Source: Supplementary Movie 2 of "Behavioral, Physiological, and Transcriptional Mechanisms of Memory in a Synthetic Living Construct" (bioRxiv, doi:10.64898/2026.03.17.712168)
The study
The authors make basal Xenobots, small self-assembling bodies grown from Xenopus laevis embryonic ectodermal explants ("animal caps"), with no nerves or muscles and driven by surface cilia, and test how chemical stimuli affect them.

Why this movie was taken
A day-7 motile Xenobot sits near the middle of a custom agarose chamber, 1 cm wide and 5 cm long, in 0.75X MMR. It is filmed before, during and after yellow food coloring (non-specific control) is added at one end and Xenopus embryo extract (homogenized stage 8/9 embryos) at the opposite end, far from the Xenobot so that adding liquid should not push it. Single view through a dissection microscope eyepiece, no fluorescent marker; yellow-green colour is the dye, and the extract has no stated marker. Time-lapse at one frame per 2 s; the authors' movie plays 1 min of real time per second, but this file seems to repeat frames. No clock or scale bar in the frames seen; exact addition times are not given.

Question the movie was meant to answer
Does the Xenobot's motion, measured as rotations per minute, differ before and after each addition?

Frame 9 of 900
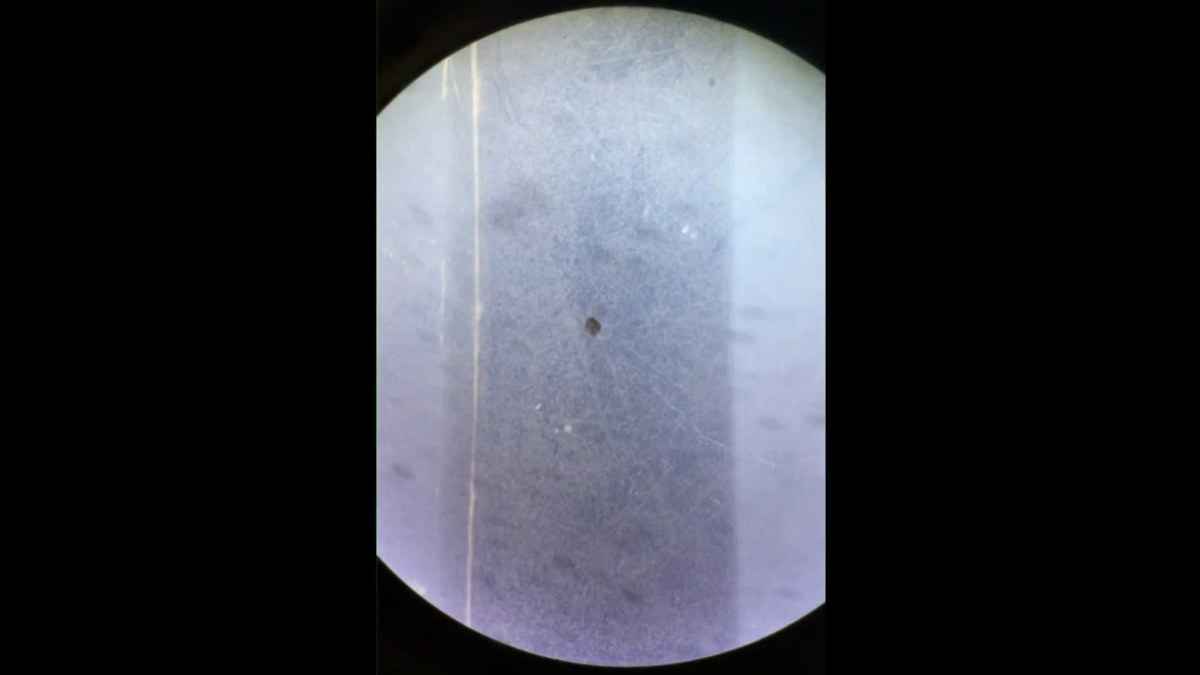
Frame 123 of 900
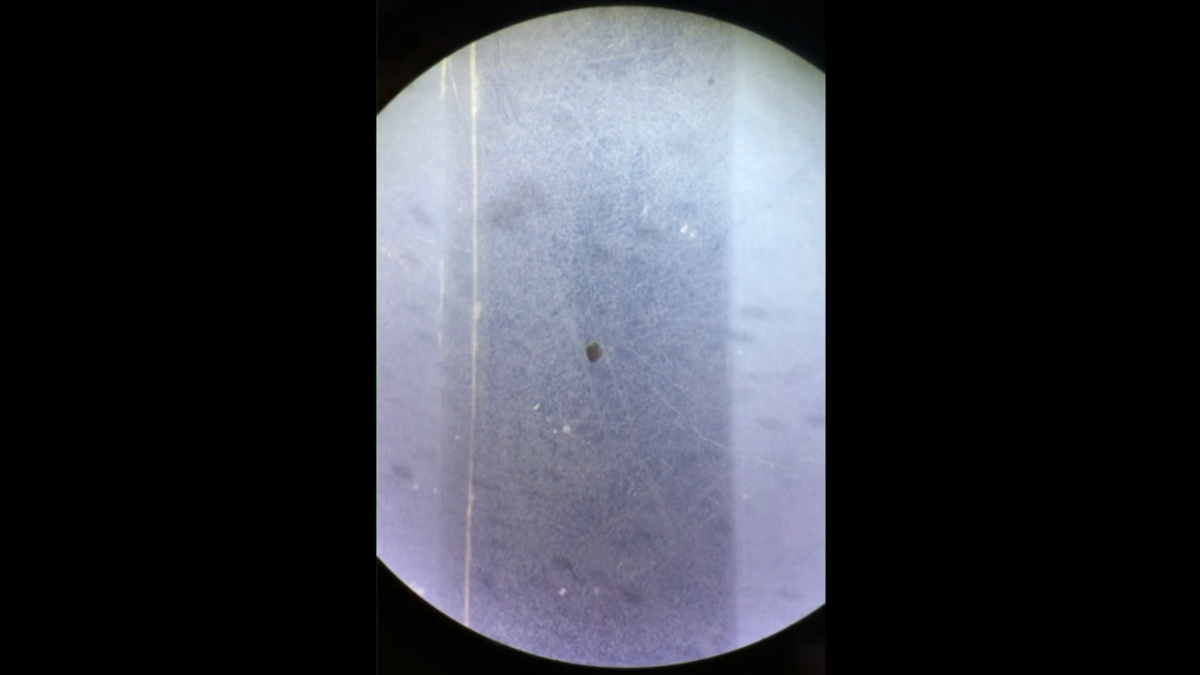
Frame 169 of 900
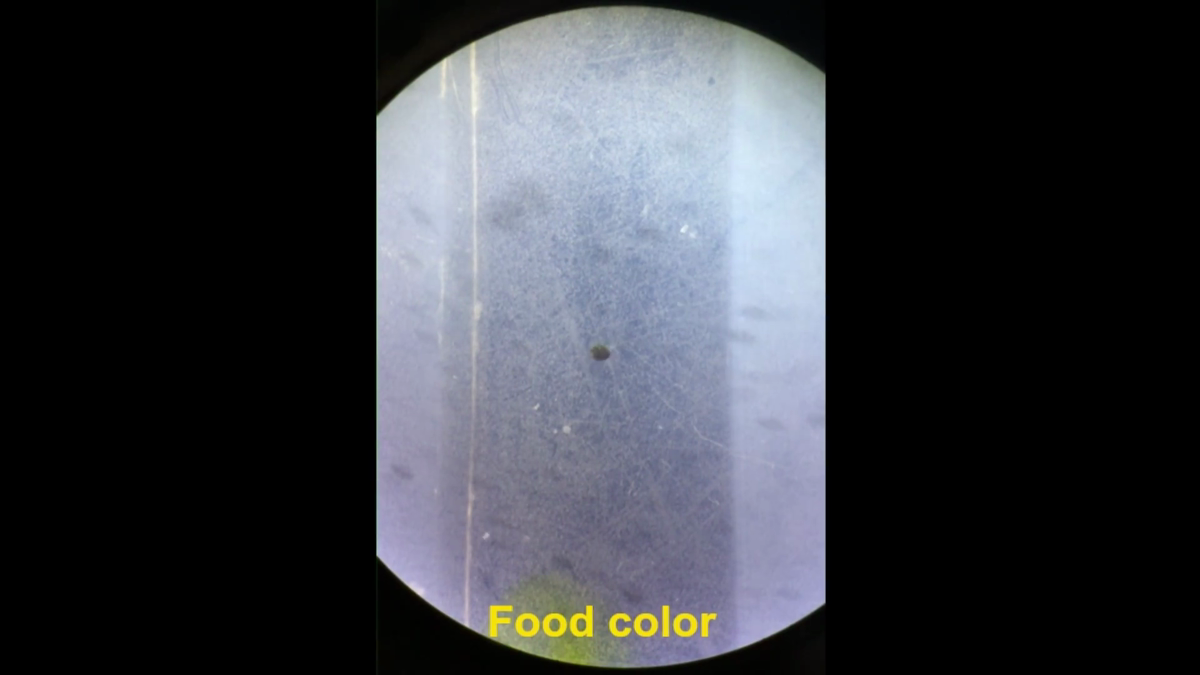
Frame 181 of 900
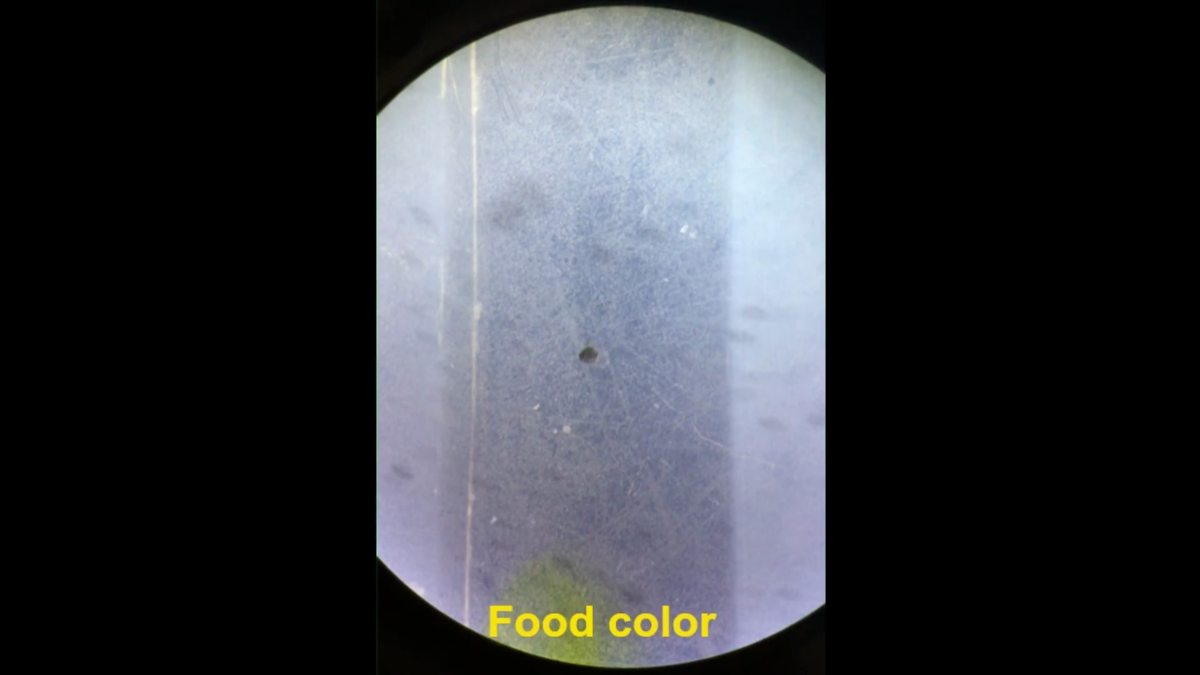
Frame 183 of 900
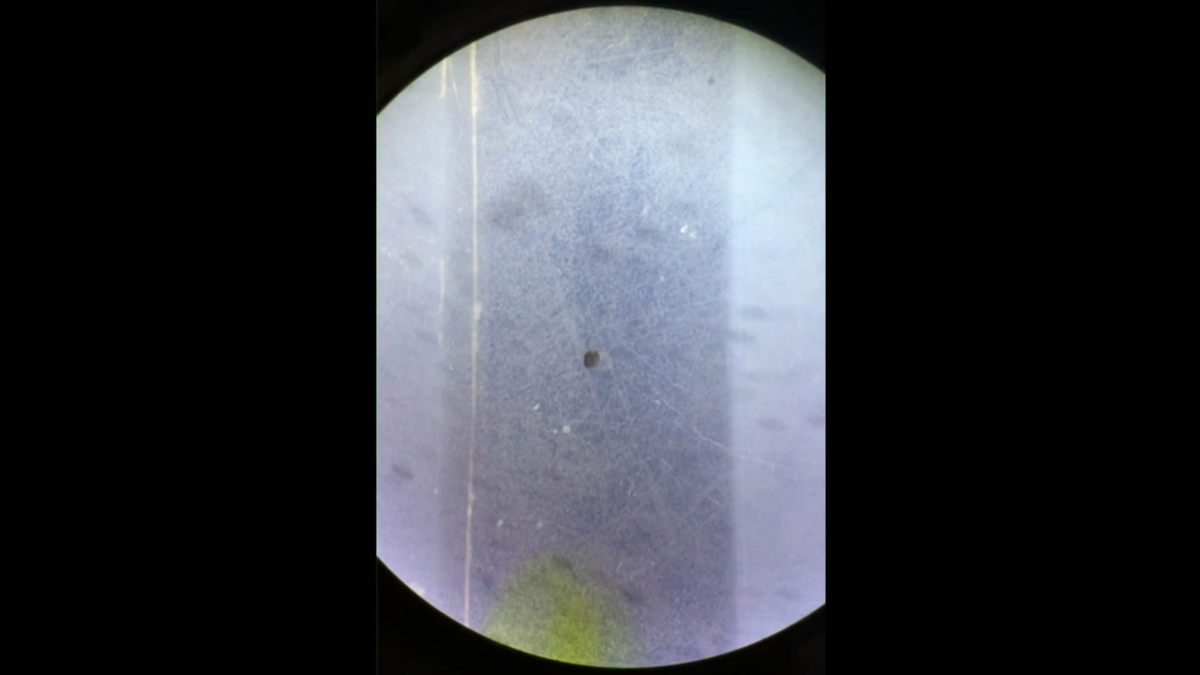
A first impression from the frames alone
Spin rises about 1.7-fold while the loop stays 0.5-0.55 mm wide. Seen: loop width and counterclockwise handedness persist while the period falls from about 21 to 12 file frames, and the same body face keeps leading. Orbital speed and spin therefore rise in nearly fixed proportion. Inference: in viscous-dominated swimming, radius is speed over spin rate, so a uniform gain in ciliary drive, or a matching fall in drag, preserves the loop. Patchy activation of some multiciliated cells, or reoriented beating, would usually change it. This suggests a body-wide gain control separate from the fixed steering geometry.

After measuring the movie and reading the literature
One Xenobot spins faster along a near-constant loop
One cilia-driven Xenobot turned about 1.75 times faster over half an hour while the size of its small loop changed by no more than about 8 percent, but the two other Xenobots that could be tested in the same study changed loop size when their speed changed (1 of 3 kept it).

The claim that matters most, a general body-wide gain control separate from steering, is untested in this movie and fails to repeat elsewhere: 1 of 3 Xenobots kept its loop radius as its speed changed.

In that one, the observation holds. Over about 57 turns the turning period falls from 21.2 to 12.0 file frames (1.42 to 2.50 rpm), always counterclockwise. Two contrast-corrected trackers give an 8% shrinkage of radius and a third gives +1%. Orbital speed rises nearly in proportion to spin, with an exponent between 0.83 and 1.05. The same face keeps its place: images rotated by orbital phase superpose within 5 degrees from start to end, while scrambled phases do not. Drift along the channel also rises, at 2.6-3.2 px per turn. Strict constancy is not met: every exponent excludes zero, radius wandered about 6% early on at steady spin, and drift rose faster than spin.

Timing complicates the cause. Spin begins to climb around frame 125 and climbs steadily through frames 160-300, before the extract label. Extract cannot explain the whole rise; warming, recovery or the dye may contribute.

In viscous swimming radius is speed divided by spin, so any common multiplier preserves it. Uniform gain does this, but so does strengthening one dominant thrust patch, which pushes and turns the body together. The paper describes rotators as guided by their most intense thrust, and Fig 3E shows one thrust strengthening after extract. A mechanical rival also survives: the turning centre lies inside the body's own outline, so the loop may be an off-centre body spinning about a sliding contact.

In Movie 3, a bot whose loop is wider than its body slowed by 17% before ATP while its radius grew 12%; this also shows that the method can detect a change. In Movie 1, near extract, speed almost doubled while arc radius opened from 32 to over 200 px, though the exposure was close and one-sided and the clip contains a cut.

The paper reports and plots the rise in rotations per minute; no passage or figure examined measures radius against spin. It explains extract responses by thrust reorientation, which sits awkwardly with this bot's near-unchanged loop. Speed-independent path geometry is known in Tetrahymena, and force addition is standard.

Verdict: a real regularity in one individual, a new example of known low-Reynolds-number kinematics.

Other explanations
1. Contact or shape-set pivot, about 0.3. For: turning centre lies inside the body's own footprint near its inner tip, so the loop could be an off-centre body spinning about a resting point, with radius fixed whatever drives the spin. In Movie 3 the radius (12-13 px) exceeds the body radius (about 8 px from area 213 px) and does vary. Against: the centre moves about 3 px per turn, so no fixed pin; sliding or rolling contact remains possible. Untested: contact is not visible from above.
2. Single dominant patch strengthened, about 0.35 (overlaps the best explanation). For: Fig 3E and 3G. Against: no flow map of this bot.
3. Warming under the lamp, or recovery after handling, as a contributor, about 0.3. For: smooth rise starting before extract. Against: the paper's mean response to food colour is null and to extract significant (Fig 1G-H). No temperature record found in the passages read.
4. Fall in drag, under 0.05. Dye and extract would not be expected to thin the medium (inference).
5. Tracking artefact, under 0.05 for the near-constancy. Three trackers agree on period, and the same fit detects a 12% radius change in Movie 3. Segmentation under dye limits radius accuracy to about 8%.
6. Passive carriage as part of the drift, about 0.3. For: drift steps up near frames 440-520, close to arrival of the milky front, and exceeds proportional scaling. Against: constant ambient flow would make drift per turn fall as spin rises, and it does not.

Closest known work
Nearest: PMC8531007 (opened, passages): Tetrahymena swim helices whose pitch is robust to changes in forward velocity, and two species with different speeds have similar pitch. Same: path geometry, a ratio of speed to revolution rate, does not depend on speed. Differs: single cell, free 3D helix. Left as new: the near-constancy within one multicellular biobot while it speeds up, in 1 animal.
PMC7616083 (opened, passages): choanoflagellate colonies; each cell's propulsion adds linearly in Stokes flow and helix radius is speed over rotation rate. Same physics; no stimulus or gain change.
PMC8187229 (opened, passages): simulated multiciliated swimmers; helix radius proportional to speed over circling frequency and dependent on beat pattern. Theory only.
PMC10811512 (opened, passages): human Anthrobots have a persistent circular movement class (92% self-transition). Similar biobots; passages read contain no radius against speed during speeding up.
PMC12015265 (basal Xenobot transcriptomes): seen in search only, not opened.

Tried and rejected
The apparent constancy of the fixed-threshold tracker was not preferred because its mask shrank under the dye. A first nonlinear fit returned no output and was replaced by a linear period scan. The ATP run-down in Movie 3 was not used to fit radius: tracking failed in the label section, the bot moved elsewhere during the addition, then stopped within about 25 frames. Flowtrace Movies 7 and 13 were unsuitable. Repeated file frames were not supported: the track changes smoothly at every kept frame, though only every second frame could be checked. Attributing the whole speed-up to extract was rejected because acceleration begins before the extract label. Strict proportionality was rejected: exponents exclude zero.

